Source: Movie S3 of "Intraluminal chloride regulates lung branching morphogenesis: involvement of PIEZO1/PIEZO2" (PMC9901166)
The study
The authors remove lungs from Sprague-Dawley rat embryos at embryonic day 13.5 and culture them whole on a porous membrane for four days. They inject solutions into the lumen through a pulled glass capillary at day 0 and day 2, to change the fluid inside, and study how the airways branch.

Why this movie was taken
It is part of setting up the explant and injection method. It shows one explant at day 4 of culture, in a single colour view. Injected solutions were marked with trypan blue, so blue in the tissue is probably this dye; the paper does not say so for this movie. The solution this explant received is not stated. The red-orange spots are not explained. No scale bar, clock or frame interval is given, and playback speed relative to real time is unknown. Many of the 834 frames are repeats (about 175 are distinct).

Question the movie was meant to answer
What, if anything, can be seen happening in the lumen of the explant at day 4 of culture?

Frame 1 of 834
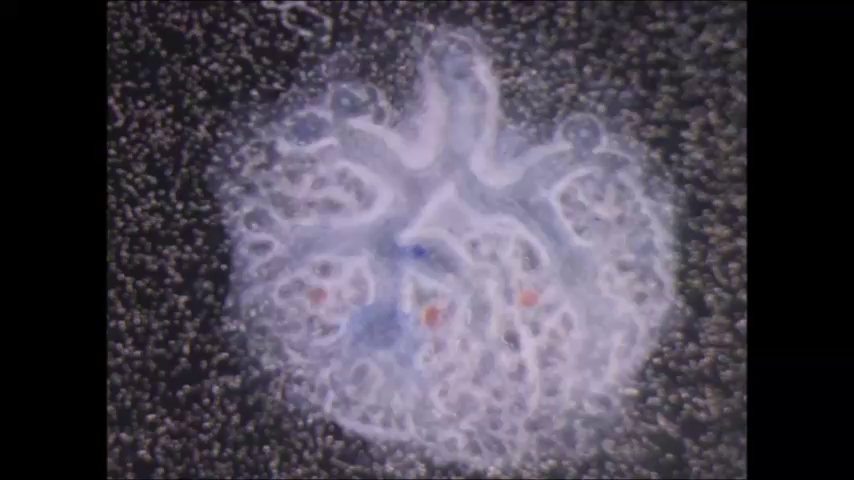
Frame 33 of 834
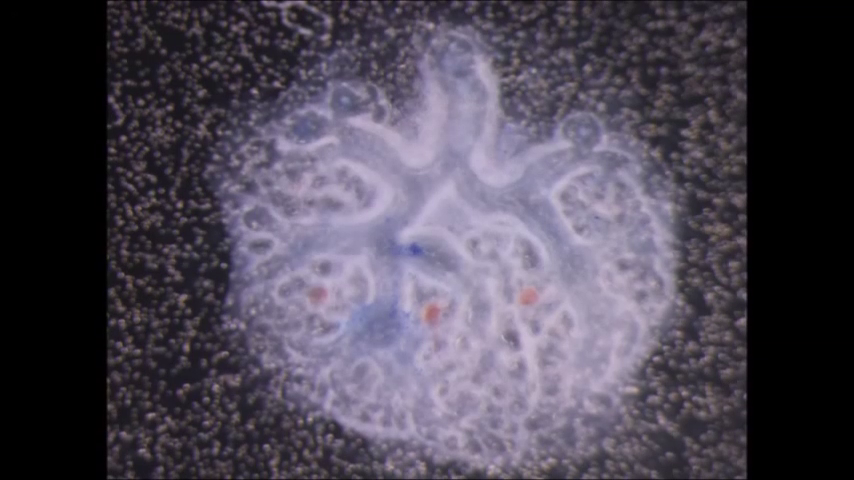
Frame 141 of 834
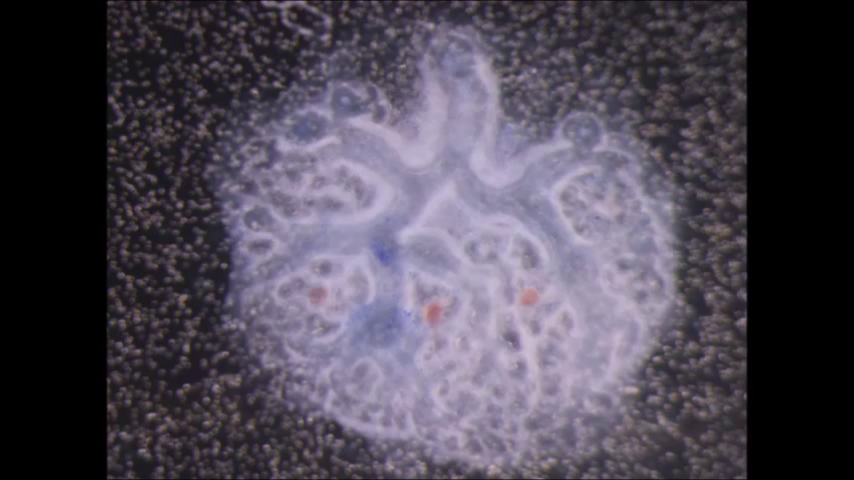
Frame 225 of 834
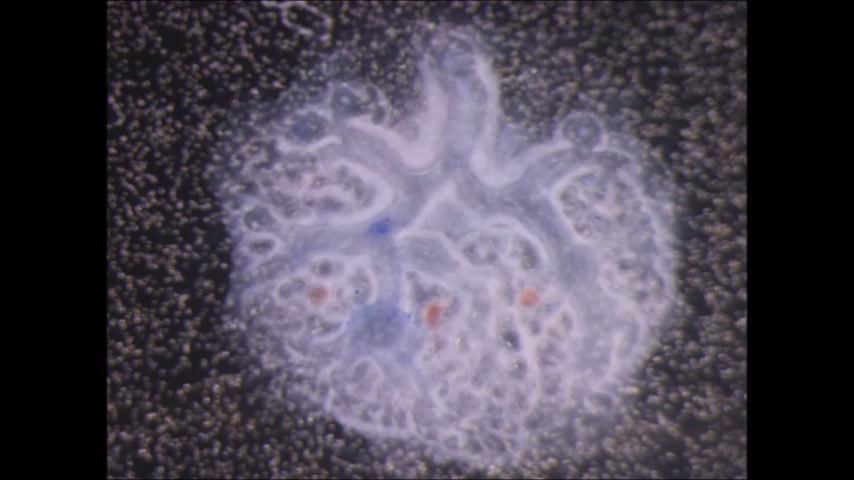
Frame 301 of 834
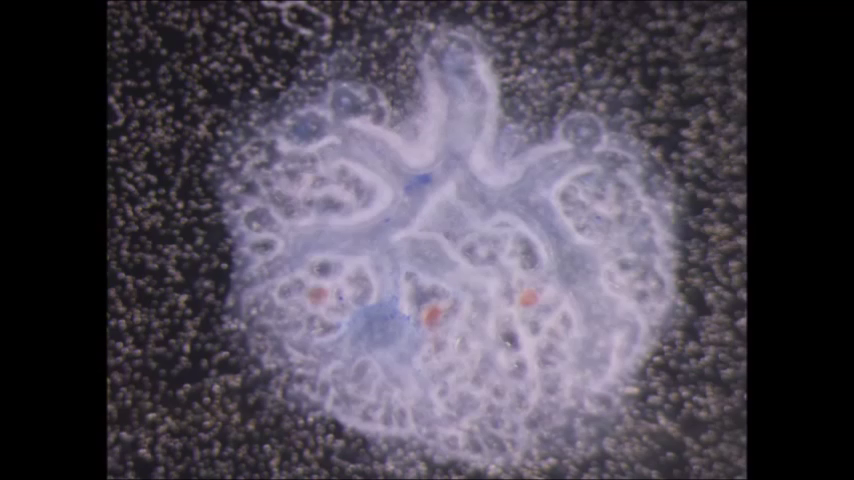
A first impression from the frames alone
Neighbouring airways constrict in opposite directions: toward the junction in the medial branch, away from it in the distal airway. The medial branch narrows in its outer part before its mouth, and the distal airway then narrows beside the junction before its farther part. From the junction's point of view, one wave arrives and the next leaves. Fetal airway waves are usually described as running from proximal to distal, so a start in the outer medial branch is unexpected. Inference: a peripheral pacemaker site, or a wave that enters one branch and turns into its neighbour through continuous muscle, could produce this.

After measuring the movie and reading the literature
Airway squeeze climbs one branch, descends its neighbour
In the one contraction filmed in one cultured rat embryo lung, the airway narrowed first in the outer part of a central side branch, then towards that branch's mouth, and afterwards outwards along a neighbouring airway, although such waves are usually described as running outwards from the top.

What cannot be tested comes first. There is one contraction, in one explant, without calcium or muscle imaging, and movement is already present when the film opens. The other two movies show injections and cannot test repetition. The claim is therefore about the order of narrowing in 1 of 1 event; cause and pacemaker site are untested.

Fetal airways squeeze rhythmically, and open papers describe these waves as starting proximally and running distally. The first reader proposed that here one airway narrows towards a junction and its neighbour away from it.

The pixels support this. In the medial branch, ten-percent narrowing runs from frame 65 in the outer part to about 96 near the mouth, in order at 5 of 5 usable sites. In the distal airway, narrowing begins at about frames 157-161 beside the junction and 169-185 farther out. This second order is weaker: the two innermost sites are inverted relative to each other and noisy under jitter, leaving 3 of 5 clean. The background stays within 0.14 px while the medial wall moves about 10 px, so the event is real; but keyframes every 60 frames could distort the fine timing.

The earliest wall motion lies farther out in the continuation of the medial branch, and the left bronchus narrows last, inner site first. Dye is pushed to the junction, pauses, then moves up the main bronchus. The distal airway widens slightly first; that this is fluid arriving ahead of the squeeze is inference.

Some measurements go against a single wave. A cut nearest the mouth read mouth-first; I dropped it because its track jumps as dye passes. The mouth closes mostly while the distal airway is already narrowing. The onset map has early patches in the cranial bronchus and trachea. A second focus thus remains the main rival, at about 20%.

My reading is a wave that starts in or beyond the medial branch, probably the accessory-lobe airway, and turns the corner at the junction (70%). A fixed peripheral pacemaker is possible but unproven (15%).

The source paper reports only 'dynamic luminal movements'; Fig. 1, the one figure opened, shows stills. The nearest paper I opened models a distally moving wave in one tube. What is left as new is one observed retrograde-then-antegrade event. The primary work on a sided pacemaker in rat lung could not be read and may already cover it, so I score this as a new case of known peristalsis, of moderate interest.

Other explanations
(1) Two or more foci, one in the medial branch and another driving the distal airway. For: known proximal pacemakers; early change in the right cranial bronchus from frames 71-91 and an early tracheal patch; mouth closure overlaps distal narrowing. Against: motion spreads through the junction and the main airways are otherwise late. About 20%. (2) The wave began before the film or out of plane and entered the medial branch from elsewhere. For: movement is present near frames 30-50. Against: proximal airways are nearly still then. About 10%. (3) Passive pulling by the medial branch. For: the nearby red spot moves about 2 px by frame 179. Against: both distal walls move inward by 3-6 px after a slight widening. About 5% as the whole explanation; it may shift distal onset times. (4) Tilt, focus, drift or codec artefact. For: keyframes every 60 frames, jump at frames 25-33. Against: 10 px in the wall against at most 0.14 px in the background. About 2% for the event itself; somewhat more for the fine ordering. (5) Injection or puncture shifted the origin. Untestable: the solution is not stated. It concerns the cause.

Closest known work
Nearest opened: PMC4493131: embryonic airway peristalsis, at first weak and uncoordinated, settles into a wave moving proximodistally, with reversible movement of debris. Same: peristalsis with fluid moving out and back. Differs: a modelled single tube with a distally moving wave. Left as new: one observed event in which a side branch narrows outer-first and its neighbour then narrows inner-first. PMC3840017 (opened): says contractions start in proximal pacemaker regions, citing Jesudason 2005. PMC7176812 (opened): review, proximal pacemaker and distal direction. PMC7779808 (opened): counts contractions per minute in mouse explants; no direction in passages read. Not readable, known by title only from those reference lists: Jesudason 2005 ('Developing rat lung has a sided pacemaker region for morphogenesis-related airway peristalsis'), Featherstone 2005, Schittny 2000. They may already report peripheral or variable origins, so newness cannot be claimed firmly.

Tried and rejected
Medial cut nearest the mouth (m1): reads mouth-first, dropped because the tracker jumps between edges as dye passes. Calibre at (481,305): unstable, not used; (481,315): supportive only, onset inside a compression jump. Cranial, middle-lobe and right main bronchus kymographs: unclear walls or dye passage, no onset times taken. Lumen brightness as a second calibre measure: confounded by dye. Optical flow in Movie S1 failed on the dark featureless background; in Movie S2 it is dominated by injected dye. Flow-divergence maps after frame 235: too patchy. Searches for retrograde or ectopic-pacemaker airway peristalsis: no matching paper.

